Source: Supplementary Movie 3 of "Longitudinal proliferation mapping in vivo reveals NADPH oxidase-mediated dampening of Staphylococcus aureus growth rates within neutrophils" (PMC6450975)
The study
The authors infect the ear skin of mice with fluorescent S. aureus, image the infection site in the living, anaesthetised animal by 2-photon microscopy, and ask how bacterial growth relates to the innate immune response.

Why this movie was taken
It is part of the work on where the bacteria are relative to neutrophils. The host is a Catchup IVM reporter mouse, in which neutrophils express the red protein tdTomato, dependent on the neutrophil-specific gene Ly6G. The bacteria carry a plasmid for GFP (green), which here is a label, not a growth sensor. They were injected into the ear skin. The supplement says filming starts 4 h after infection (the main text says 3 h for this experiment). Single panel; the matching figure uses projections of 11 optical slices 3 µm apart. The printed clock runs from 0.0 to 58.5 min, over 40 frames (about 1.5 min apart if evenly spaced). Scale bar 10 µm.

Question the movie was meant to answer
How do neutrophils and bacteria behave relative to each other at the infection site, and does the location of the bacteria relative to the neutrophils change over time?

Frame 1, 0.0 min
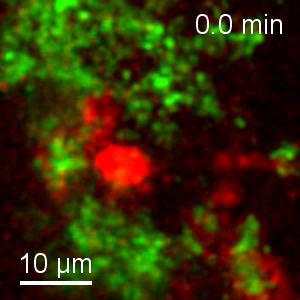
Within hours of *S. aureus* entering the skin, resident cells typically sense bacterial products and release chemokines that draw neutrophils out of dermal vessels. Those neutrophils crawl to the bacteria, engulf them into phagosomes and attack them with oxidants and granule proteins, while the bacteria can resist by clumping, surviving inside the cell or killing it with toxins. The movie asks which side of the neutrophil membrane the bacteria occupy, and whether that changes over an hour.

A few hours into infection, bacteria already far outnumber neutrophils here: GFP-labelled *S. aureus* form broad, grainy masses many micrometres across, with single cells or small clumps at their edges. Between two of these masses sits one strongly tdTomato-positive neutrophil, about 7 µm across, compact and without an obvious leading edge, so it is probably not crawling at this moment. It holds little clear GFP, so most nearby bacteria appear to lie outside it. Fainter, irregular tdTomato surrounds or mingles with bacterial clusters on both sides of it. These may be neutrophils carrying bacteria, deeper or weakly expressing cells, or dying cells leaking tdTomato. Because the projection probably collapses about 30 µm of depth, overlap alone cannot prove uptake.

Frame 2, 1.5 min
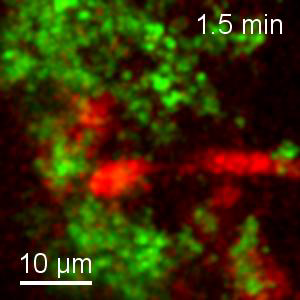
The neutrophils are actively remodelling, while the bacteria stay put. The central neutrophil has gone from compact to elongated and tapered, and its body has shifted about 2 µm toward the neighbouring bacterial cluster. My earlier guess that it was not crawling now looks doubtful, although one short step could also be repositioning in place. Actin pushing at one side and myosin squeezing the rear would probably produce this change.

A second tdTomato-positive cell or process, previously faint, is now a bright strand about 10 µm long and 3 µm wide, reaching a small GFP-positive clump. It is probably a neutrophil squeezing through a narrow gap as it enters the imaged depth. Faint tdTomato extends between it and the central cell, but does not show that they are connected.

The GFP-labelled masses keep their arrangement, as expected for non-motile *S. aureus* held in clumps. Slightly more GFP overlaps the central neutrophil, which could be uptake or bacteria above or below it.

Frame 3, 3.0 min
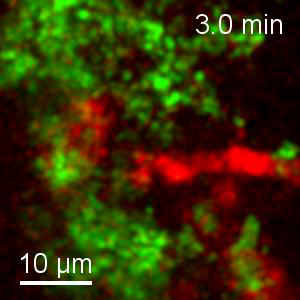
The central neutrophil has probably reversed and crawled away from the bacterial cluster it was nearing. Its brightest part now lies about 8 µm away, toward the strand-shaped cell, which would mean roughly 5 µm/min, a plausible speed for a crawling neutrophil. The taper at 1.5 min may therefore have been a new front rather than a tail, and its step toward the bacteria was not sustained. Alternatively, this cell left the imaged depth while its neighbour extended a process.

Weaker tdTomato patches behind the bright body could be a retracting rear or shed fragments. The vacated space contains dim GFP, and the displaced body shows almost none, so much of the earlier overlap probably came from bacteria outside it; the trailing patches retain a little overlap.

The strand-shaped neutrophil has thickened beside its GFP-positive clump, probably as cytoplasm gathered there. A faint tdTomato bridge now joins the two bright bodies in projection, but contact remains unproven. The bacterial masses barely move.

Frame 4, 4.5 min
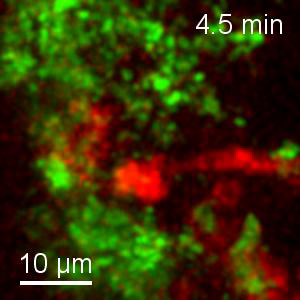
The central neutrophil has drawn itself together again on the bacterial side. Its tdTomato now fills a compact, lobed body about 7 µm across, centred 4 to 5 µm back from its brightest part at 3.0 min and covering the site of the weaker patches. Those patches were therefore probably still part of this cell, and what I called a retreat now looks more like a brief stretch: cytoplasm pushed toward the strand-shaped neighbour, then returned, probably by actomyosin contraction.

The bacteria-facing edge shows tdTomato and GFP overlapping, which could mean bacteria being engulfed, or simply lying above or below it. The strand-shaped neutrophil has thinned and its bridge has faded, so any contact was probably short-lived, although one long cell shifting its cytoplasm is also possible.

Below the strand, a faint tdTomato patch now forms a ring about 4 µm wide with no clear GFP inside, perhaps a fragment or a vacuole. The bacterial masses hold their positions.

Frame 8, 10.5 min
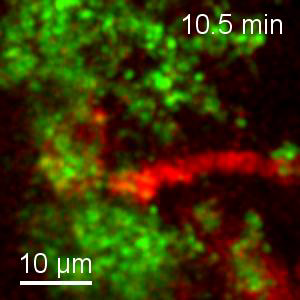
The central neutrophil and its strand-shaped neighbour now look more like one stretched cell, or two cells pressed end to end, than a pair in passing contact. The tdTomato bridge stays visible from 6 min onward, thinning and thickening, and ends as a nearly unbroken band about 25 µm long. My suggestion of short-lived contact therefore looks weaker. The bacteria-side body briefly put out a side lobe and withdrew it, rounded up at 9 min, then narrowed as the bridge filled, probably as actomyosin squeezed cytoplasm along the band. Both ends stay near bacteria, so this is remodelling without net travel. Its bacteria-side end now mixes with more GFP, compatible with uptake but unproven.

Beside it, the fainter tdTomato area shrinks to a small spot while the adjacent compact GFP clump becomes broader and more mixed with tdTomato. Non-motile bacteria were probably rearranged by a host cell holding or pushing them. The ring-like patch fades away, by leaving the imaged depth or breaking up. The large bacterial masses hold position.

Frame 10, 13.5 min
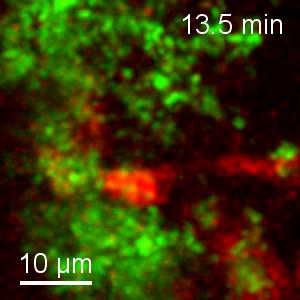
The long tdTomato band parts in the middle, and its bacteria-side end gathers into a compact neutrophil body about 7 by 5 µm. The bridge thins first, while tdTomato collects at both ends by 12 min. By 13.5 min a gap of about 6 µm is nearly empty and the far strand has dimmed. Cytoplasm draining both ways fits two cells separating slightly better than one cell retracting, so my leaning toward a single stretched cell weakens. A thinning cell drifting out of the imaged depth could also dim the strand.

The gathered body keeps a faint, thin tdTomato fringe on its bridge side, probably a sheet-like edge or cytoplasm still being drawn in. GFP now overlaps much of this body, but the overlapping spots lie where they lay at 9 min, although the body has since shifted about 2 µm. The neutrophil has therefore probably settled over or under stationary bacteria, which weakens the case for uptake here.

A bright GFP clump in the adjacent cluster moves about 1 µm toward this neutrophil. Elsewhere, host tdTomato strengthens beside the small mixed cluster across the gap, probably from another neutrophil shifting along it. The large bacterial masses stay in place.

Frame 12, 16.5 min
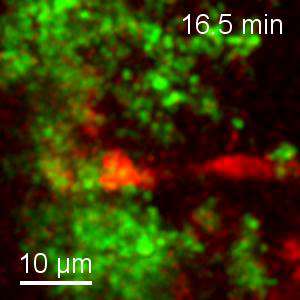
The central neutrophil takes a crawling step of about 2.5 µm toward the adjacent cluster, as a bright GFP clump from that cluster approaches it. A lobe nearly free of GFP pushes out first, stretching the cell by 15 min. The body then gathers behind it, leaving a short tail, as expected if actin advances the front and myosin pulls in the rear. The GFP spots overlapping the body do not travel with it; they keep their places as the cell slides past, so those bacteria are probably outside it.

The approaching clump behaves differently. It leaves its cluster, covers about 2 µm in 3 min and lies at the cell's edge by 16.5 min. *S. aureus* is non-motile, so a host cell probably moves it: either this neutrophil pulling it in, or the fainter tdTomato-positive cell mingled with that cluster.

The strand refills into a spindle about 10 µm long while the central body stays compact across the gap, favouring two cells.

Near the mixed cluster across the gap, tdTomato largely disappears by 15 min while the GFP-labelled bacteria remain. That neutrophil probably left or changed depth, so much of its overlap was probably contact rather than uptake. New tdTomato farther out could be the same cell or another.

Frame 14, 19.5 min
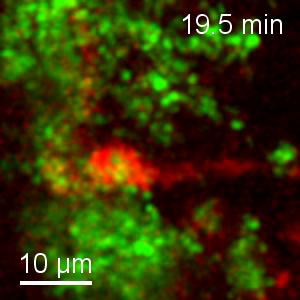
The central neutrophil probably takes in the GFP clump that had come to its edge. The clump crosses about 4 µm into the cell outline in 3 min, lying at the margin at 18 min and merging by 19.5 min with a GFP pocket 2 to 3 µm across that has stronger tdTomato around it. Cytosolic tdTomato would be excluded from a phagosome, and bacteria cannot move themselves, so this is a better case for uptake than the earlier static overlap. The clump changes shape as it merges, so its identity is not certain, and a cell wrapped around it could look the same in projection.

Over the same interval the body spreads from about 7 to 9 µm, pushing out a lobe almost free of GFP, while its strand-shaped neighbour loses most of its tdTomato by 18 min. Cytoplasm may be drawn along the band toward the bacterial side; the faint tail still points along it. This opposite change weakens my two-cell reading and revives a single stretched cell, although a separate strand cell leaving the imaged depth would look similar.

At the strand's far end, the GFP-positive clump stays put as tdTomato fades beside it, so those bacteria were probably touched rather than engulfed. The large masses hold position.

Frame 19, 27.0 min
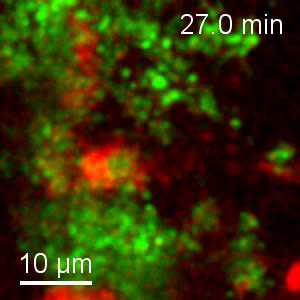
The central neutrophil probably packages bacteria into one large compartment. Its GFP looks scattered through the body at 22.5 min, then resolves by 25.5 min into a rounded pocket about 4 µm across, rimmed by tdTomato. A spacious phagosome, perhaps formed by fusion of smaller ones, would look like this. By 27 min most cytoplasm lies on one side and the rim has thinned, so a cell cupping or slipping off an external clump remains possible.

The strand disappears from its middle outward, leaving tdTomato beside the distant GFP-positive clump. The central body does not grow to match, so the single-cell reading weakens again and two separating cells look likelier.

More neutrophils arrive: very bright tdTomato bodies with little clear GFP enter the field from 24 min, below the lower mass and later at the far edge, probably fresh recruits crawling in. Host tdTomato also strengthens as a column within the upper mass, while the bacteria there barely move.

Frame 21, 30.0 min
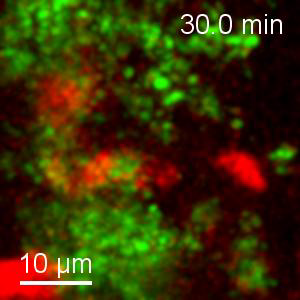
Neutrophils are crawling around and through the bacteria much faster than they carry them off. Next to the distant GFP-positive clump, one sends a thin process into the empty gap by 28.5 min. By 30 min a bright body about 7 by 4 µm lies there and the tdTomato beside the clump has gone, as if the cell squeezed its body in after its front. The clump stays behind, so this was probably contact without uptake. The cell may be a recruit or the former strand cell returning.

Within the upper mass, the tdTomato column gathers by 28.5 min into a patch about 7 µm away, probably a neutrophil threading between bacteria that barely move. A very bright cell also shifts along the far side of the lower mass, though a second arrival is possible.

The central neutrophil stretches and dims. Its GFP pocket turns irregular, lying between separated tdTomato patches rather than inside a rim, so my single large phagosome looks less likely; a cell draped over a clump, or breaking up, fits too.

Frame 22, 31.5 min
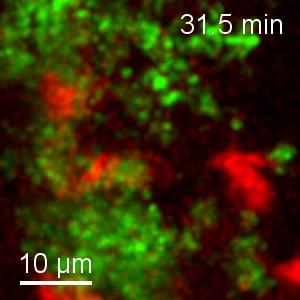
Neutrophils are probing and patrolling the bacteria, while the central one loses ground. The gap neutrophil, a plain elongated body at 30.0 min, now branches: one arm reaches back to the edge of the distant GFP-positive clump, while its opposite lobe extends about 2 µm farther away. Competing actin-driven fronts would produce this shape. The clump stays put with little tdTomato over it, so this looks like renewed contact rather than uptake, and my picture of a cell simply leaving the clump was too simple.

The bright tdTomato beyond the lower mass shrinks and lies about 5 µm farther along its margin. One crawling cell could do this, but the cell is cut by the field edge and two bright bodies were there at 24.0 min, so I cannot tell one cell from two. A bright neutrophil also reappears at the far edge, where one stood at 27.0 to 28.5 min, so this need not be a new recruit.

The central neutrophil's tdTomato shrinks to a narrow strip and its separate patch beyond the GFP pocket nearly vanishes, yet the GFP remains. That weakens secure containment: the cell is probably withdrawing, changing depth or leaking cytoplasm as it dies.

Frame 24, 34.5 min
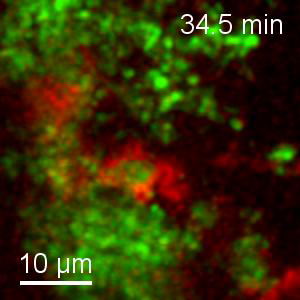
The gap neutrophil abandons its probe of the distant GFP-positive clump and probably pulls its cytoplasm back to the central bacteria. By 33.0 min its outward lobe has almost gone, leaving a strand about 8 µm long with a faint bridge toward the GFP pocket, where tdTomato is returning. By 34.5 min the strand has nearly emptied and bright lobes flank the pocket, about 10 µm away. That is roughly 3 to 4 µm/min, reasonable for a crawling neutrophil. This reciprocal shift revives the single stretched-cell reading, though a gap cell joining a separate central cell fits too.

My suggestion that the central cell was dying now looks less likely. tdTomato again encloses much of the pocket, compatible with a phagosome or a renewed wrap around an external clump, while the distant clump stays behind.

The neutrophil entering at the far edge reaches the mixed cluster by 33.0 min, then draws back slightly. The very bright cell beneath the lower mass leaves view, so contacts keep turning over around nearly stationary bacteria.

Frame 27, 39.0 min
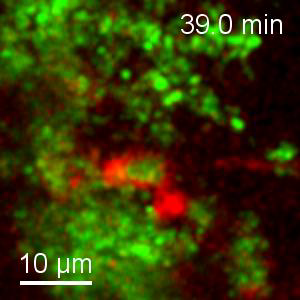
The bacteria-associated tdTomato now resolves into what are probably two neutrophils, one holding bacteria and one nearly free of them. The lobe beside the GFP pocket gathers within 1.5 min into a bright body, shifts about 3 µm toward the lower mass by 37.5 min, then stalls and rounds to about 4 µm across. It remains linked to the pocket-bearing cell by a narrow neck, so one cell with two lobes is still possible.

In the pocket-bearing cell, cytoplasm collects at the end opposite that body, while thinner tdTomato again rims a GFP pocket about 5 by 3.5 µm. This renewed enclosure favours a large phagosome or tight wrapping around bacteria over slipping off them.

A thin strand refills beside the distant clump while both central bodies stay bright, weakening my revived single stretched-cell reading.

The patch at the upper mass disperses by 37.5 min and the far-edge neutrophil largely leaves, probably by crawling out or changing depth, while the large bacterial masses remain in place.

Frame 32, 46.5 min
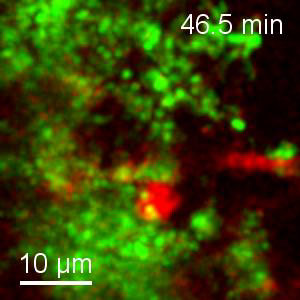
The central neutrophil loosens its hold on the GFP pocket and turns to bacteria at the lower mass. At 40.5 min the bright body shrinks while cytoplasm swells the far end of the pocket-bearing cell; by 42.0 min the reverse happens, and the body then grows to about 6 µm as tdTomato drains from around the pocket. This exchange favours one cell with two lobes over my two neutrophils at 39.0 min. The pocket's bacteria keep only dim tdTomato, yet creep about 2 µm toward the strand while neighbouring spots stay fixed, so a host cell is probably still pulling or holding them.

Two small GFP-positive spots beside the body barely move while tdTomato spreads over them between 43.5 and 46.5 min. An advancing phagocytic cup would look like this, making it a strong candidate for uptake, though overlap in depth remains possible.

A GFP clump next to the bright body doubles in brightness between 39.0 and 40.5 min and stays bright. That is too fast for growth, so it probably shifted in depth, perhaps pushed by the neutrophil.

The strand at the distant clump brightens and reaches beneath it while the central body stays bright, so it is probably a separate neutrophil making renewed contact. The large masses remain.

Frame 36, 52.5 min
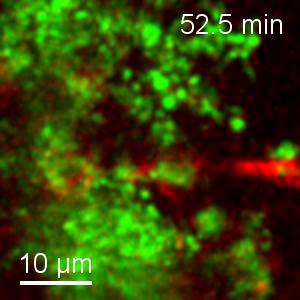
The central neutrophil lets go of the two small bacterial clumps it seemed to be taking up. Its tdTomato spreads almost fully around both by 49.5 min, the body shrinks at 51.0 min, and by 52.5 min only a faint strip remains. Both GFP spots then sit free in their original places, so my strong candidate for uptake at 46.5 min was probably a reversible embrace or overlap in depth.

The GFP pocket behaves differently. As the body empties, tdTomato returns to both of its ends, and the pocket shifts about 2 µm farther toward the strand while nearby bacteria barely move. Non-motile bacteria need a carrier, so a host cell probably still holds them, by phagosome or tight wrapping. The returning tdTomato looks too little to account for the lost body, so some of the cell probably changed depth.

The strand thickens beneath the distant clump without moving it. Another bright neutrophil passes the far edge between 48.0 and 51.0 min.

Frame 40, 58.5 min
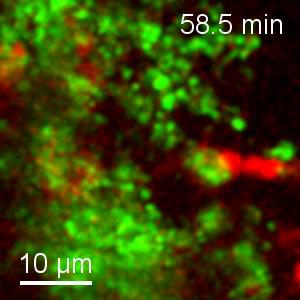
A neutrophil now carries bacteria away, giving the best evidence for uptake in this movie. The GFP pocket travels about 5 µm toward the strand in 6 min, faster than its earlier creep, and rounds to about 5 µm across, while nearby clumps, including bacteria that had lain against its rear, stay put. tdTomato appears ahead of the pocket at 54.0 min and grows into a bright body pressed against it by 57.0 min, as the trailing tdTomato fades. This fits a crawling cell with cytoplasm in front and bacterial cargo in its rear, probably in a large phagosome, although a tightly gripped external clump could also be dragged.

The carrier could be the central neutrophil or the strand cell taking over: most central tdTomato had already gone by 52.5 min, and a narrow waist now joins the strand to the new body. Cytoplasm flowing along one cell or two touching neutrophils would both fit. The strand's far end thins beneath the distant clump, leaving those bacteria behind.

tdTomato also strengthens within the upper mass, and another bright cell enters at the edge. Most bacteria remain in place, apparently outside neutrophils, after an hour of mostly reversible contacts.

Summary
Neutrophils hunt by crawling: actin pushes a front forward, myosin gathers the rear, and membrane wraps bacteria into phagosomes. Non-motile *S. aureus* can resist by persisting in clumps too large to engulf.

At 0.0 min a compact neutrophil lies between large GFP-labelled masses and holds little clear GFP. Over the next 10.5 min it forms a band about 25 µm long with a second tdTomato-positive cell or process; one cell or two was never settled. GFP overlapping its body at 13.5 min stays fixed as the cell steps on, so those bacteria were probably outside. A bright clump then leaves the adjacent cluster, reaches the cell's edge by 16.5 min and probably merges into a tdTomato-rimmed pocket by 19.5 min. tdTomato later opens and closes around this pocket, enclosing much of it at 34.5 min.

From 24 min other bright neutrophils enter and leave, while embraces of small clumps reverse (43.5 to 52.5 min). The pocket creeps toward the strand from about 30 min, then moves faster with a bright neutrophil from 52.5 to 58.5 min, ending about 10 µm from its 34.5 min position. The large masses stay largely in place.

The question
The movie answers the question partly. Neutrophils are highly dynamic around bacteria that hardly move, and most contacts leave the bacteria where they were.

The location does change for one group. The central neutrophil shows little GFP at 0.0 min, a clump moves to it between 13.5 and 19.5 min, tdTomato surrounds a GFP pocket at 25.5 to 27.0 and 34.5 min, and the pocket moves with a neutrophil at 54.0 to 58.5 min. This supports a shift from outside to probably inside, or at least tightly held.

Most bacteria still appear extracellular at 58.5 min. The projection cannot prove enclosure, and one field gives no proportion of bacteria taken up and shows nothing about killing.

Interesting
1. The pocket's bacteria keep their GFP for over half an hour. Pocket GFP rises about 1.6-fold from 34.5 to 58.5 min, but the free masses rise about 1.3-fold too, so much of this is probably a shared change in depth or brightness, or growth. In other work, mouse neutrophil phagosomes turn alkaline, about pH 8.5 (PMC4401748), and oxidants, probably HOCl, bleach GFP in engulfed *S. aureus* (PMC9900177). Lasting GFP could mean weak oxidant attack or an unsealed pocket. Confidence is low. A second, oxidant-resistant bacterial label with single optical slices would test it.

2. Neutrophils touch or wrap clumps, then leave them, as at the distant clump (30.0 to 34.5 min) and the two small clumps (49.5 to 52.5 min). Clump size or poor opsonisation may block uptake. I am fairly sure of the reversals, unsure of the cause. Clumping-deficient or pre-opsonised bacteria would test it.

3. tdTomato repeatedly fills the same path toward the distant clump (10.5, 39.0 and 58.5 min). A gap between collagen fibres might guide the cells. Confidence is moderate for reuse, low for collagen. Second-harmonic imaging of collagen with single-neutrophil tracking would test it.

